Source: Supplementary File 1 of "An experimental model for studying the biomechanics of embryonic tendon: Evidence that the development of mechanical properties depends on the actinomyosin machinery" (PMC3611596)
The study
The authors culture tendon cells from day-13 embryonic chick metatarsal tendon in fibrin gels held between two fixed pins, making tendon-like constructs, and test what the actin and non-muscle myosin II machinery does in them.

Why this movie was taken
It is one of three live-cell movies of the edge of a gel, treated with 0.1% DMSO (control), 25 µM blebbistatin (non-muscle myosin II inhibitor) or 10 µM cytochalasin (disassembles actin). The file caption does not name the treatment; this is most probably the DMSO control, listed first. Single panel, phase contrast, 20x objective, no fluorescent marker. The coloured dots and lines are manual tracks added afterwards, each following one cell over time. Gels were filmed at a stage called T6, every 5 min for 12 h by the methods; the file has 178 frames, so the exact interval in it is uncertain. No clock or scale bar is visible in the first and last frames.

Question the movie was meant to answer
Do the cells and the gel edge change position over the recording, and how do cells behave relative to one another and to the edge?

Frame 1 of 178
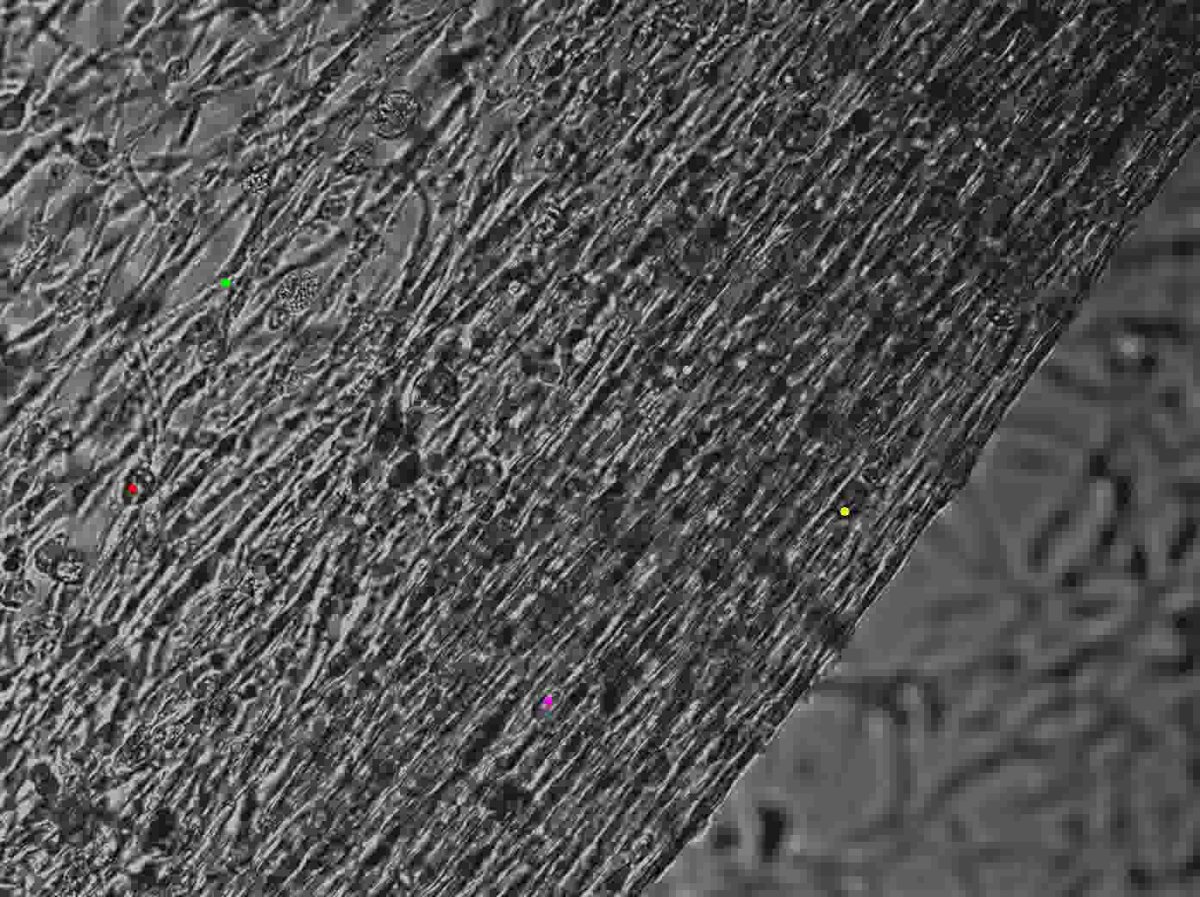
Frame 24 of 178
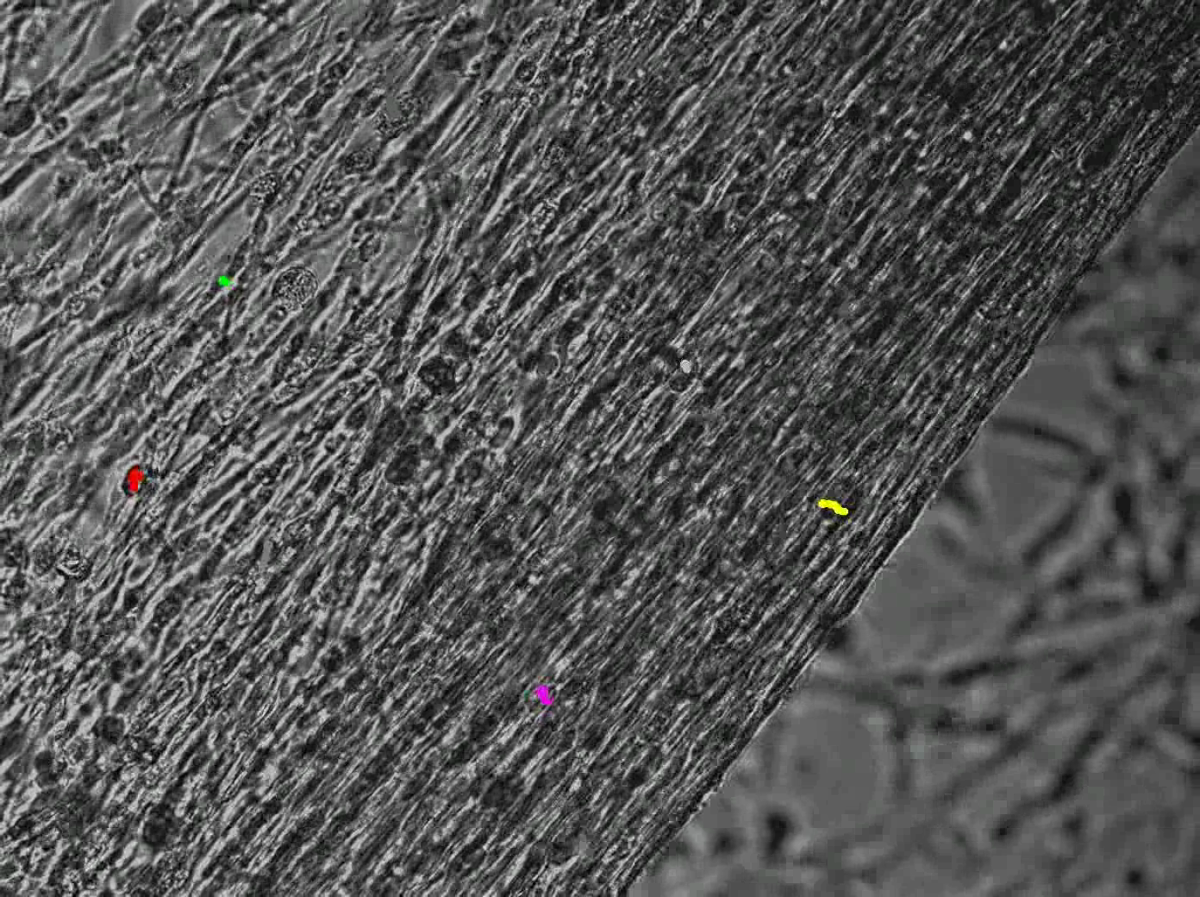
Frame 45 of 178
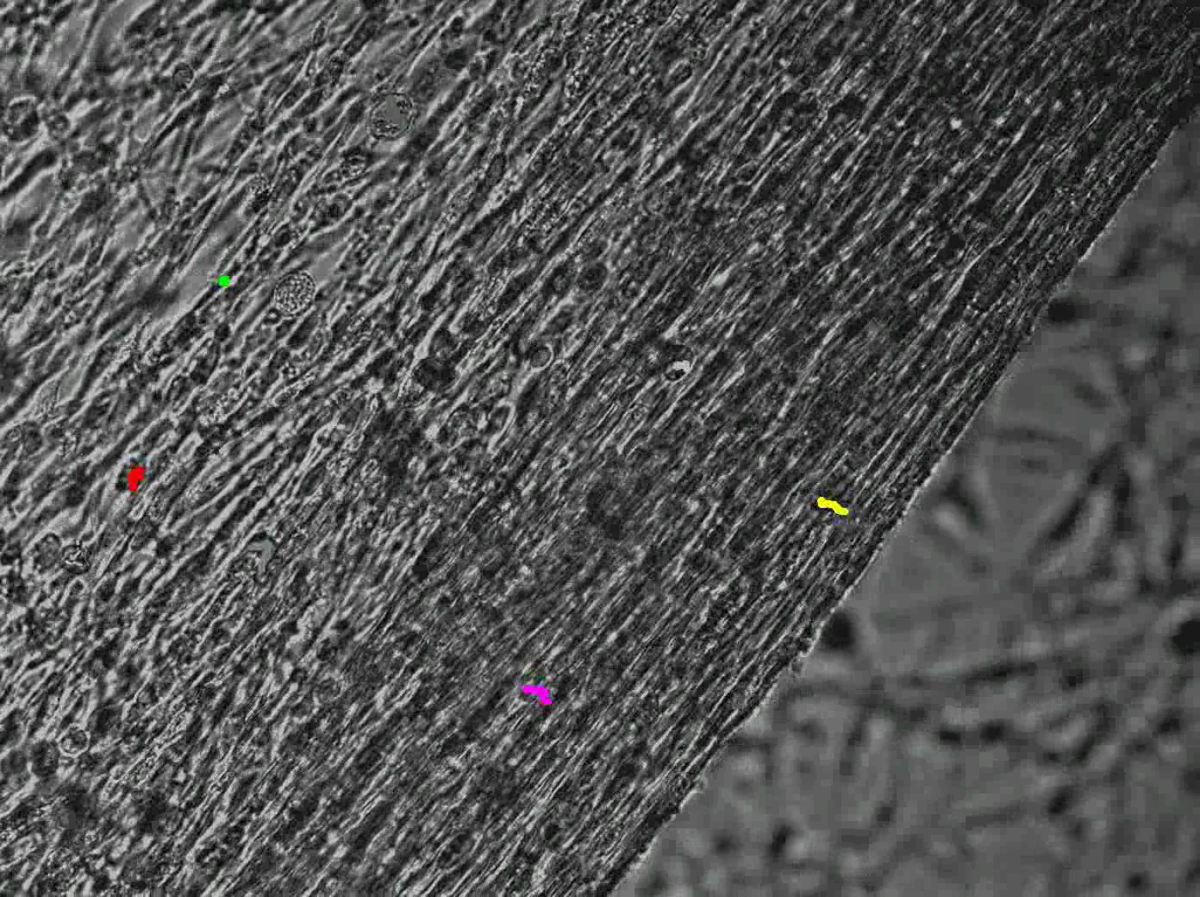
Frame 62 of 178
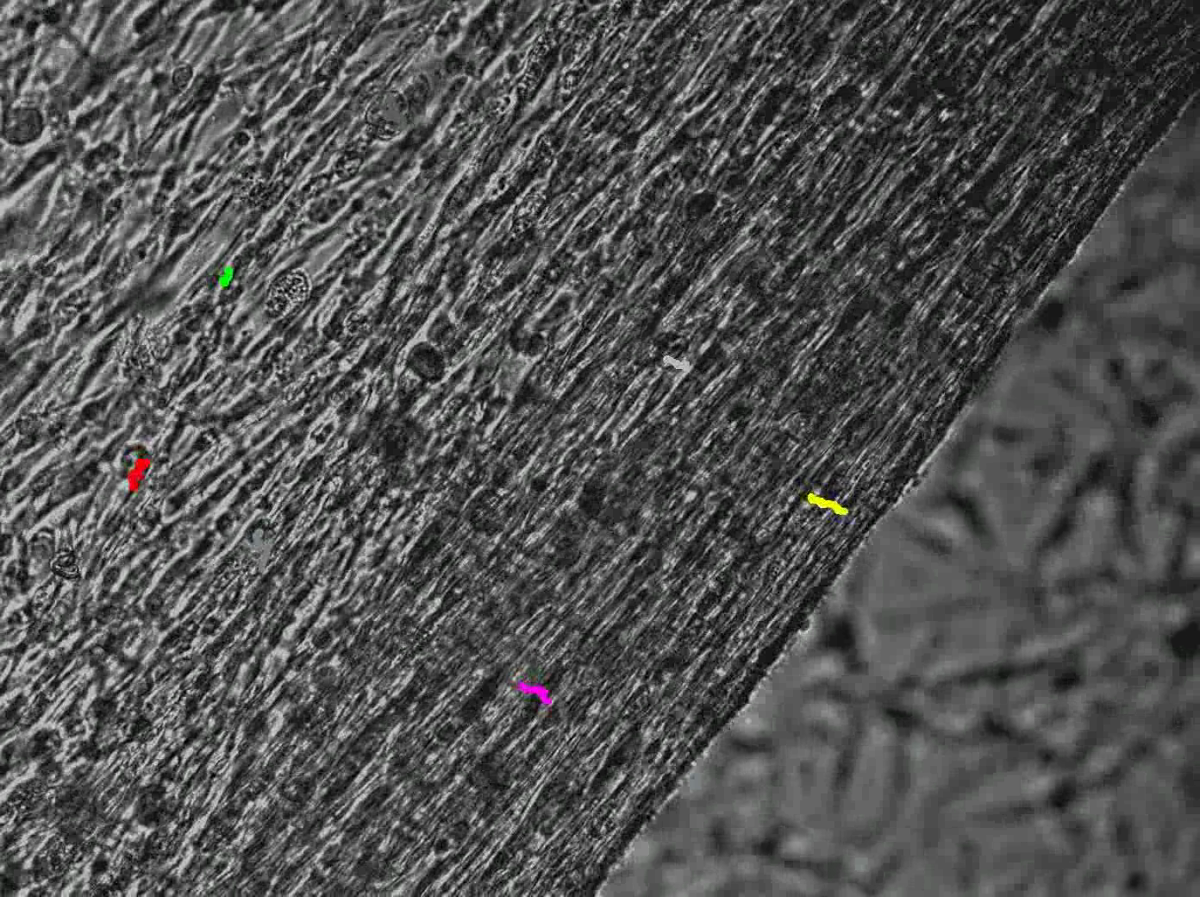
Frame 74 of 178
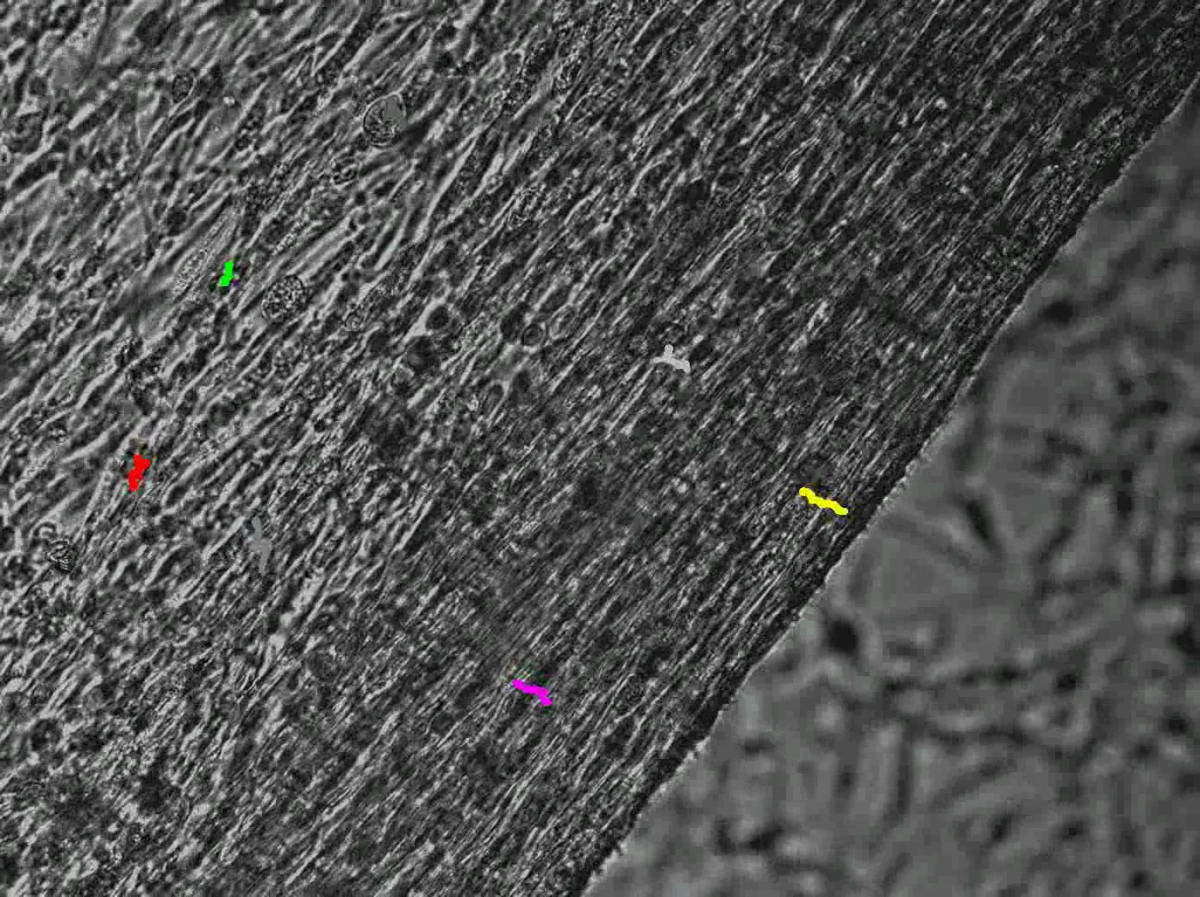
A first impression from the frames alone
Cells at about the same depth travel very differently along the fibres: marked cells advance while rounded granular bodies stay put. Seen: the granular cell and the refractile body lie at roughly the same distance from the margin as the marked rounded cell. Until about frame 112 both move slightly inward and show little or no travel toward the upper pin, while the marked rounded cell goes clearly that way. The deepest marked cell, which lies farther from the margin than the granular cell, also moves lengthwise. Displacement is therefore not a function of distance from the margin alone, which my notes mostly assumed. Inference: loosely attached or dead rounded bodies may let the matrix slide past them, adherent cells may crawl along the fibres, or the bodies may lie at another height in a tissue that shears through its thickness. Positions are read from small frames, so amounts are rough. This is the best opening in the film for cell-versus-matrix slip.

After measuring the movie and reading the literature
Contracting gel slides past one stationary body
As one sheet of tendon cells contracts, objects at the same distance from its edge travel very different distances along the fibres; uneven flow of the whole sheet explains much of this, but one of eight objects measured, a small angular body, stays nearly still lengthwise while its surroundings move past it.

What cannot be tested comes first: one focal plane, no beads, no viability dye and no second contracting gel. The cause of any lag is therefore open.

The control gel is pulled inward, and its contents also drift along the fibres toward the upper right. Three objects equally far from the margin do not travel together. The red marked cell, the granular cell and the refractile body start at depths 612, 600 and 616 px; in frames 15-112 they move +50, -8 and -9 px along the fibres. The observation is correct.

The title's rule, marked cells advancing while rounded bodies stay, is not. The marked cell at the top is itself round and granular and moves -18 px lengthwise, while rounded bodies nearer the margin move with their surroundings.

Each object must be compared with its neighbours. Lengthwise flow at one depth falls from a median of 50 px to 7 px across the field in frames 60-111. Red sits in the fast part and the granular cell in the slow part. With the gradient removed, red leads by 7 px and the granular cell lags by 12 px, against a texture null of about plus or minus 12 px. Uneven flow thus explains most of their difference there. It does not explain everything: over frames 15-112 the granular cell still trails by 27 px, and the blue-marked cell by 18 px. Much of that arises in frames 15-60, where the texture measurement is weakest.

One object of eight is clearly different. The refractile body moved about 0 px while the local flow moved 50 px. Of 1,317 texture tracks only 3 lagged by more than 20 px, one of them touching this body. A ring-shaped body some 40 px away moved +42 px while it moved -4; their inward travel was alike, 12 and 16 px. Its positions are hand readings because automatic tracking failed.

This relative motion is seen in projection only. It may be slip along fibres, or a body at another height in a shearing tissue. Its loss of focus by frame 118 suggests height, but the moving ring-shaped body blurred as well, so the evidence is weak. Whether the body is dead, loose or a cell is unknown.

The two drug-treated movies do not contract and offer no test.

The paper says cells move in unison and keep their relative positions, yet its Fig. 12 shows long and nearly zero tracks together. The nearest other opened paper reports contraction with little migration. What is left as new is a measured lengthwise flow gradient and a single lagging body.

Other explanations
A. Adherent cells actively crawl: red matches its texture lengthwise (lag -4; -7), which speaks against. Yet red, green, b5 and b7 all lead by 5-11 px in frames 60-112 and red leads inward by 11-14, which is in the direction crawling predicts though within the lengthwise null of +/-12 px. Texture is itself largely cells, so collective crawling over unseen matrix is not excluded. 10-15%.
B. Rounded granular bodies as a class lag: for, granular and blue both lag (26, 18 px) along with the refractile body; against, rounded red, b5, b7 and b9 do not, and the granular and blue lags in frames 60-112 (12, 9 px) are at or inside the edge of the texture null. Three laggards of eight and early bias leave it open; about 15-20%.
C. Shear through thickness: could explain refractile and the smaller lags; one focal plane cannot test it. 50% for the refractile body.
D. Tracking or mark artefact: real for the red track jump at frame 114 and the failed automatic refractile tracking; the hand readings and ring-body pair still show the lag. 5%.
E. Stage drift: cannot give different lags within one neighbourhood; apparent background drift was up to 17 px per axis and itself unreliable. Under 3%.

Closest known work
Nearest opened: PMC3611596 (source, opened): same movie and tracks; says relative positions are kept; unequal tracks visible in Fig. 12. New here: the measured lengthwise gradient and one lagging body.
PMC2764386 (opened, keyword passages): fibroblasts contract collagen by pulling fibres with little migration (0 of 8 cells crossed the matrix in 16 h; 1 of 32 moved in 4 h). Same: contraction mostly without migration, matrix moved relative to cells. Differs: no aligned construct, no body passed by tissue flow.
PMC5001707 (opened, keyword passages): depth-dependent cell distribution in post-held microtissues; no body-versus-tissue motion in the passages read.
PMC6650198, PMC9911700, PMC11285874: search openings only, not opened; anchored-gel height compaction, local strain in microtissues, convection versus migration in aggregates.

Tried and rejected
Ensemble correlation in 96-px windows: integer locking, replaced by patch matching. First dense run gave no output, rerun more cheaply. Automatic refractile tracking failed, replaced by hand readings. Drawn dots for red rejected because they leave the body. Background as drift reference rejected as too changeable. Treating the granular cell as a clear slip case: narrowed, because its frames 60-112 lag (12 px) is at the edge of the null; but the idea that the gradient alone removes its whole lag was also rejected. The sharpness contrast as proof of another height: weakened by the ring-shaped body blurring as well. The searches returned no paper on bodies left behind along fibres in tendon constructs; this is a limited search.

